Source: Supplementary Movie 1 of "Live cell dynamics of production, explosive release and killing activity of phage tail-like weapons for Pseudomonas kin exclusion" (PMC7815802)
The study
The authors examine R-tailocins, contractile phage tail-like particles encoded in the genomes of plant-associated Pseudomonas bacteria. They use mutants, electron microscopy and live imaging to study how the particles are made and what part they play in competition between closely related strains.

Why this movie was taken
It follows R-tailocins inside living Pseudomonas protegens CHA0 after treatment with mitomycin C, a DNA-damaging drug used to induce tailocin production. The sheath proteins of the strain's two tailocins are tagged at their native chromosomal loci: tailocin #1 with mScarlet-I (magenta) and tailocin #2 with sfGFP (green). Cells lie on an agarose patch containing mitomycin C, at about 22 °C. The transmitted-light image is grey. The legend lists bright field, mCherry and GFP channels from left to right, but the frames seen here are a single overlaid panel. White arrows, where present, were added by the authors. The clock (upper right) gives minutes after induction, 70 to 182 min, one image every 2 min. Scale bar 5 µm.

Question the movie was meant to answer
Where and when do the two tailocin signals appear, and what happens to them and to the cell over time?

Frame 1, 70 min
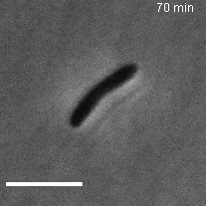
This single Pseudomonas protegens cell carries gene clusters for two R-tailocins, headless relatives of contractile phage tails. Each particle has a rigid tube wrapped in a contractile sheath, with a baseplate and fibres that recognise a target's surface; when the sheath contracts, it drives the tube through the target's envelope and kills it. Particles have no secretion route: in related pseudomonads, DNA damage activates RecA, repression of the cluster is relieved, and after assembly a phage-type holin and endolysin burst the producer. Release therefore costs the cell its life and can benefit only its kin. Here mitomycin C crosslinks the DNA, and sheath fusions report each tailocin: mScarlet-I for #1, sfGFP for #2. The movie asks whether one cell makes both, where they gather, and how they leave.

At 70 min the cell is still intact, a dense, smooth, gently bent rod with a sharp outline, so its envelope is holding its contents. It is about 6 µm long with no clear division septum, which would fit SOS-blocked division, though one frame cannot show that. Neither sheath reporter is visible yet. Transcription may already have begun, since fluorescence lags behind it through translation and fluorophore maturation, with mScarlet-I and sfGFP maturing at different rates.

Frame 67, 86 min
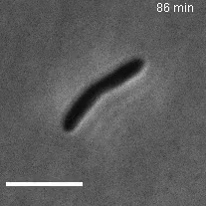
The cell is still growing, so mitomycin C has not shut down its metabolism. It lengthens steadily from about 6 to 7 µm in 16 min, roughly a fifth, while its width stays about the same. That pace would double its length in about an hour. Rods like this generally elongate by inserting new peptidoglycan along the side wall, guided by MreB, so the old poles are simply pushed apart, as both are here. Continued growth matters because making hundreds of sheath subunits per particle needs working ribosomes and energy.

The mid-cell bend has become a little sharper, but no constriction or separation is clear. Lengthening without division fits the SOS response blocking FtsZ-ring assembly, though an undamaged cell could also grow this much between divisions. Neither sheath reporter is visible yet, so any sheath made so far remains too scarce or too immature to detect. The outline stays sharp and dense, with no sign of lysis.

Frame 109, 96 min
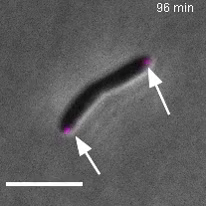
The cell has begun concentrating the sheath of tailocin #1 near its two poles. The mScarlet-I fusion first shows faintly at 88-90 min beside one pole, along the side wall. By 94 min that signal is at the pole tip, so a focus moved there or a new one replaced it. A focus at the opposite pole appears at 92 min, and both then brighten, reporting more mature sheath protein in each.

Large assemblies diffuse poorly through the nucleoid, so crowding by DNA probably pushes them into the DNA-poor poles; a polar anchor is another possibility. Each focus is too small to resolve and could hold one particle, a cluster, or unassembled sheath.

Tailocin #2 is not yet visible. Since sfGFP usually matures at least as fast as mScarlet-I, maturation alone is unlikely to explain this; later or weaker expression, or a higher detection threshold, could. The cell is still intact and lengthening, to about 7.5 µm, so accumulation precedes any lysis.

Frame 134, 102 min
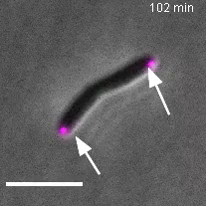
The cell keeps adding tailocin #1 sheath at the same two polar sites. Both mScarlet-I foci brighten steadily and roughly in parallel, and no distinct third focus appears along the cell, as expected if both poles draw on one cytoplasmic pool of sheath. In contractile tails generally, a tape-measure protein fixes tube length, so one particle can hold only a set number of sheath subunits. Continued brightening therefore probably means more particles are collecting at each pole, although fluorophore maturation or sheath not yet built into particles would look the same.

The foci stay at the tips as growth pushes the poles apart, taking the cell to nearly 8 µm. This supports retention at the poles but cannot separate nucleoid exclusion from anchoring. Any sfGFP signal is at most a faint hint near mid-cell, too weak to count as tailocin #2. The sharp, dense outline shows no sign of lysis.

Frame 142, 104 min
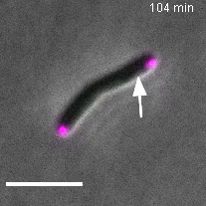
The cell is probably beginning to show the sheath of tailocin #2, so one bacterium would be making both particles. The sfGFP signal, only a doubtful hint at mid-cell two minutes ago, is now a weak haze along the middle of the cell, mostly on the inner side of the bend. It trails the first mScarlet-I signal by about 14-16 min. The haze forms no clear focus, even at the side wall near one pole where the authors' arrow points. That would fit sheath subunits still free in the cytoplasm, since contractile sheaths generally polymerise only on a tube and baseplate. Scattered small particles would look the same, and the signal is weak enough that autofluorescence cannot be excluded until it brightens. Bright mScarlet-I could also hide faint sfGFP at the tips.

Tailocin #1 sheath still builds up in both polar foci, which have brightened again. The cell remains dense and sharply outlined, so its envelope is holding while the second particle's sheath starts to accumulate.

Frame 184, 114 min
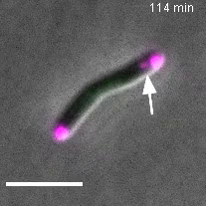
The cell has started a second tailocin #1 assembly site near one pole, suggesting that polar clusters grow at least partly by recruiting sheath structures formed nearby. A separate mScarlet-I focus emerges at 106-108 min, about 1 µm inside the existing polar focus. It brightens roughly in place until 112 min, then lies closer, about 0.9 µm away, at 114 min. Brightening before moving fits sheath polymerising or particles gathering there, followed by displacement poleward. One small step could still be diffusion, and the two have not merged. This corrects my reading of the arrow at 104 min: it marks this site, not the sfGFP haze.

The haze has strengthened along the cell's middle, making autofluorescence unlikely, so this cell is very probably making tailocin #2 as well. Its sheath still forms no distinct focus, although mScarlet-I glow could hide some near the poles. The cell keeps elongating, to roughly 8.4 µm, and remains intact.

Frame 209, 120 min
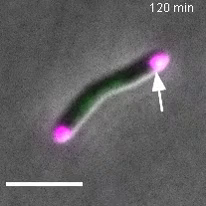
The cell has now delivered the second tailocin #1 focus to its polar cluster, and tailocin #2 sheath is very probably gathering at that same pole. The mScarlet-I focus lies about 0.9 µm from the polar one at 114 min and 0.7 µm at 116 min, then is indistinguishable from it at 118 and 120 min. Successive poleward steps without return make a purely random wander less likely. They still need no motor: diffusion biased by nucleoid exclusion, then trapping among packed particles, would suffice.

sfGFP begins to rise inside this cluster at about 116 min and forms a distinct core by 118-120 min. The opposite tailocin #1 cluster saturates the display over a similar area without such a core, so saturation alone does not explain it, although a change in the bright-field image of the pole could add a little. Particles of both types therefore probably collect at one pole. The sfGFP haze is also clearly stronger on both sides of the bend, where it may be sheath not yet built into particles. The cell remains intact and slightly longer.

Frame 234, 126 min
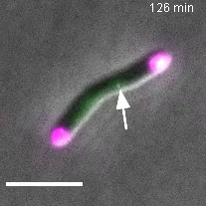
The cell is loading tailocin #2 sheath into one polar cluster far more than into the other. sfGFP in the near cluster's core climbs almost to the display limit by 126 min, while the opposite tailocin #1 cluster shows no comparable core. Chance could produce such unequal sharing if the first particles assembled nearer that pole and were trapped there; a difference between the poles is also possible.

A small new focus appears at 124 min against the side wall, on the inner side of the bend and about 3 µm from the nearer cluster, and is in the same place at 126 min. mScarlet-I and sfGFP rise there by about the same amount, so it probably contains both sheaths, although a refractile speck on the bright cell edge could look the same at this stage. It could be one particle of each type or several, perhaps squeezed between nucleoid and membrane.

The haze strengthens further, both mScarlet-I clusters keep growing, and cell growth carries them slightly farther apart. The cell remains intact, so both sheaths accumulate together before any lysis.

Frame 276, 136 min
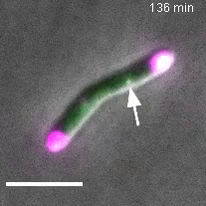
The cell keeps the mid-cell sheath structure nearly in place until 134 min, then shifts it roughly 0.5 µm toward the nearer pole by 136 min. It now lies about 2.5 µm from the polar cluster there, a step too large for growth alone. A pause followed by a jump suits a particle wedged beside the nucleoid or briefly held at the membrane, then freed. One step does not establish directed transport. The two reporters stay about equally strong in it, with mScarlet-I slightly ahead at 132 min, which fits a mixed group.

Tailocin #2 sheath continues to accumulate. Its core in the near cluster broadens until it saturates the display, and small sfGFP foci appear in the far cluster from about 130 min, so both poles probably now hold both tailocins, though unequally. The haze also reaches nearer both poles, as a diffusible pool would. A faint mScarlet-I-like spot at the bend needs confirmation.

The cell remains intact but elongates only about 4-6% in 10 min, well below its initial pace, perhaps because DNA damage or tailocin production is limiting growth.

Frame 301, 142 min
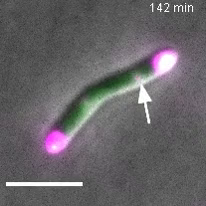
The cell is still moving the small sheath structure toward the nearer pole, which makes transfer from a mid-cell site to the polar cluster more plausible. Its distance from the cluster falls from about 2.5 µm to 1.9 µm by 140 min, then is similar, about 2.1 µm, at 142 min. Advance followed by a pause fits a particle diffusing through gaps around the nucleoid better than a steadily running motor.

mScarlet-I now exceeds sfGFP in this structure, most clearly at 142 min, so it very probably contains tailocin #1 sheath. Because the two signals were about equal when it first appeared, a mixed group remains likely; particles turning or moving between sequential exposures could change the balance from one image to the next.

Tailocin #2 sheath still builds up. The sfGFP haze strengthens slightly, the near-pole core stays saturated, and the small sfGFP foci in the far cluster persist without approaching the near core in size. The cell elongates slowly and remains intact.

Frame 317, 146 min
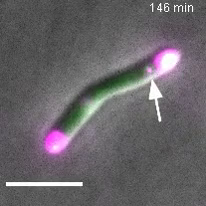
The cell is carrying the small sheath structure most of the way to the polar cluster, and the structure now looks like a mixed group holding both tailocins. At 144 min it resolves into an sfGFP spot and an mScarlet-I spot side by side, about 0.2 µm apart, with tailocin #1 on the poleward side. That supports particles of the two types lying together and travelling as a group. Movement between sequential exposures could still separate the two signals.

Its distance from the cluster's centre falls from about 2.1 to 1.8 and then 1.1 µm, the larger step last. At 146 min mScarlet-I dominates, with only faint sfGFP beside it. This again fits irregular diffusion along the nucleoid edge, ending where DNA thins near the pole. Arrival there would add to a cluster already rich in both sheaths.

The doubtful spot at the bend persists and is clearer, so it is probably another tailocin #1 structure still trapped mid-cell. The cell remains intact.

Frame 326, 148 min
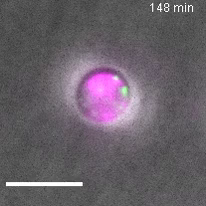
The cell has lost its rod shape, most likely because endolysin has cut the peptidoglycan that held it. Within 2 min it becomes a sphere about 3.6 µm across, with nearly three times the rod's estimated volume but only about a fifth more surface. That fits water entering down the osmotic gradient and rounding a membrane no longer restrained by its wall. In P. aeruginosa the same change precedes bursting and depends on the pyocin cluster's endolysin, with holin expected to let it reach the wall (PMC4834629). Neither protein is imaged here, and CHA0 also carries two prophages (PMC9213528) that could supply lysis enzymes.

Tailocin #1 sheath is still mostly inside but spreads into two broad patches, probably the former polar clusters loosening as rod geometry and nucleoid confinement vanish. Tailocin #2's large near-pole core is gone as such: two compact sfGFP spots remain at the periphery, on the side where that pole lay, so part of the cluster has probably dispersed. Whether the diffuse haze leaked out or persists cannot be judged beneath the widespread mScarlet-I. Rounding preceded any visible docking of the small moving structure.

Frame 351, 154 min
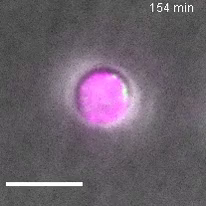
The rounded cell still holds its particles, so losing the rod shape and releasing tailocins are separate steps. It stays a sphere about 3.5 µm across for 6 min. Water entry has therefore probably balanced or lost its driving force, perhaps because small solutes leaked through holin lesions while the remaining envelope keeps large particles in.

Inside, tailocin #1 sheath spreads from two patches into an almost even fill: the gap between them closes mostly by 150-152 min and is nearly gone at 154 min. This supports the polar clusters being loose, confined groups rather than fused aggregates. Free particles of this size should cross the sphere in seconds, so released DNA or gradual unpacking probably slows them, though display saturation may exaggerate the evenness.

Tailocin #2 behaves differently: its two sfGFP spots stay at the periphery, the larger stretching along the envelope and looking whiter as mScarlet-I overlaps it. They may be stuck to membrane or wall remnants, or clumped together.

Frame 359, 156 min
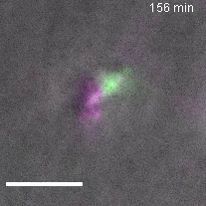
The cell has burst, releasing most of its tailocin #1 into the surroundings and completing the lysis that began with rounding. After about 8 min as a sphere, it loses its outline within one 2-min interval, so the last barrier probably failed abruptly. In phage lambda, spanins break the outer membrane, and cells without them stop as spheres (PMC10865782); rupture of the weakened envelope under residual pressure would look the same.

At least three quarters of the mScarlet-I signal vanishes, probably because freed particles dilute or leave focus. A faint mScarlet-I veil rises several µm from the cell at about this time, as spreading particles would produce. A dim tailocin #1 streak remains beside a compact tailocin #2 patch, their centres about 1.9 µm apart. Both lie within the cell's former footprint, so leftover DNA, envelope debris or agarose probably holds them. The two may have clumped separately, though motion between sequential exposures could exaggerate the separation.

The sfGFP patch lies on the side of the former tailocin #2-rich pole and is much broader than the peripheral spots, so mScarlet-I had probably masked part of it in the sphere.

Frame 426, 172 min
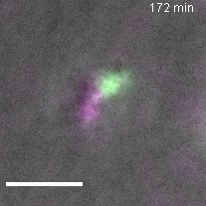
The lysed cell's remaining sheath stays trapped where the cell died, so bursting did not free every particle. Tailocin #1 and tailocin #2 patches remain next to each other for 16 min with almost no drift, whereas free particles should diffuse away within seconds to minutes. They are probably tangled in leftover DNA, stuck to envelope fragments or pinned by the agarose. Material held this way would have little chance of reaching a competitor.

The steady separation shows that the two patches really are distinct, so motion between exposures is not needed to explain it. They meet only at a paler junction where a few particles of both types may mix.

The tailocin #2 patch brightens by about a third, mostly by 164-166 min, and its bright core widens slightly. With the cell burst, new synthesis is very unlikely; late sfGFP maturation or settling into focus could explain it. The tailocin #1 signal first falls by about a fifth, then largely recovers. Its brightest part moves from the junction to the end away from tailocin #2 by 166 min, suggesting the debris is still loose enough to rearrange.

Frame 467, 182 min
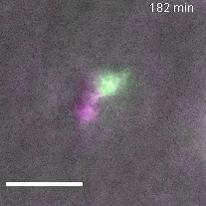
The dead cell's remaining tailocins have largely settled: the two patches stay about 2.1-2.2 µm apart between their brightest points, with the same pale junction. Only the tailocin #1 end changes slightly, its mScarlet-I peak becoming a little brighter, which fits particles clumping, debris contracting or a small focus change. The rearrangement inferred at 172 min has therefore nearly stopped.

Neither remnant shows a sustained loss in the 26 min since bursting, so the trapped sheath proteins are neither escaping quickly nor being degraded quickly. Fluorescence cannot show whether these sheaths are still extended and able to fire, or already contracted and spent.

Overall, this one cell very probably made both tailocins. Tailocin #1 appeared first and gathered at both poles. Tailocin #2 followed as a mid-cell haze and then collected mainly in one of those polar clusters. Both were lost or left behind through a single two-step lysis, rounding then bursting. Killing of a competitor is not shown.

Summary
R-tailocins are headless, contractile phage-tail relatives that kill related bacteria. They have no secretion route, so the producer must lyse to release them. In this *Pseudomonas protegens* cell, mitomycin C damages DNA, which in related pseudomonads derepresses tailocin genes through RecA. The cell keeps elongating without visible division, from about 6 µm at 70 min, and slows after about 104 min. Tailocin #1 sheath appears at 88-92 min and concentrates at both poles. One extra focus joins a polar cluster by 118 min; another small structure, probably mixed, approaches it from 134 to 146 min. Tailocin #2 sheath emerges as a mid-cell haze at about 104 min, then very probably collects in one polar cluster from 116-120 min, with only small foci at the other pole from about 130 min. Between 146 and 148 min the rod becomes a sphere, most likely because endolysin has cut its wall. The sphere holds most tailocin #1 signal until it bursts between 154 and 156 min. At least three quarters of the tailocin #1 signal then disappears, while separate remnants of both sheaths stay in place to 182 min.

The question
The movie answers clearly when the signals appear in this cell and how it ends, but only partly where each tailocin assembles. Tailocin #1 is polar from 92-96 min (104 min frame). Tailocin #2 follows at about 104 min along the cell's middle, and a large core of it very probably shares one pole with tailocin #1 from 118-120 min (120 and 136 min frames). Both signals very probably share one cell and one lysis: rounding at 148 min, bursting at 156 min, trapped remnants at 182 min. The display saturates at the poles, so amounts there cannot be compared. Single particles are not resolved, only one cell is followed, and killing is not shown.

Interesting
1. Tailocin #2 sheath lags by about 15 min, starts diffuse, and then collects mainly at one pole, whereas tailocin #1 forms foci at both almost at once. This could mean later expression, or sheath made before tubes and baseplates can seed it. I am confident of the lag, less of the polar imbalance and its cause. Swapping the fluorophores, viewing separate channels and deleting tube or baseplate genes would test it.

2. Sheath structures approach one pole in uneven steps (106-118 and 134-146 min), and the later one probably carries both tailocins. Nucleoid exclusion probably biases their diffusion, but polar anchoring is possible; confidence is moderate. Faster tracking with a DNA stain, and changing nucleoid compaction, would separate these.

3. The sphere keeps particles for about 8 min, whereas most round *P. aeruginosa* cells burst within a minute (PMC4834629), and even bursting leaves both sheaths in neighbouring, separate patches. The outer membrane may be a last barrier, since phage lambda lysis without spanins stops at a sphere (PMC10865782), and DNA or debris may trap particles. The delay is clear, the causes are guesses. Spanin mutants, membrane dyes and added DNase would test them, ideally across many cells.

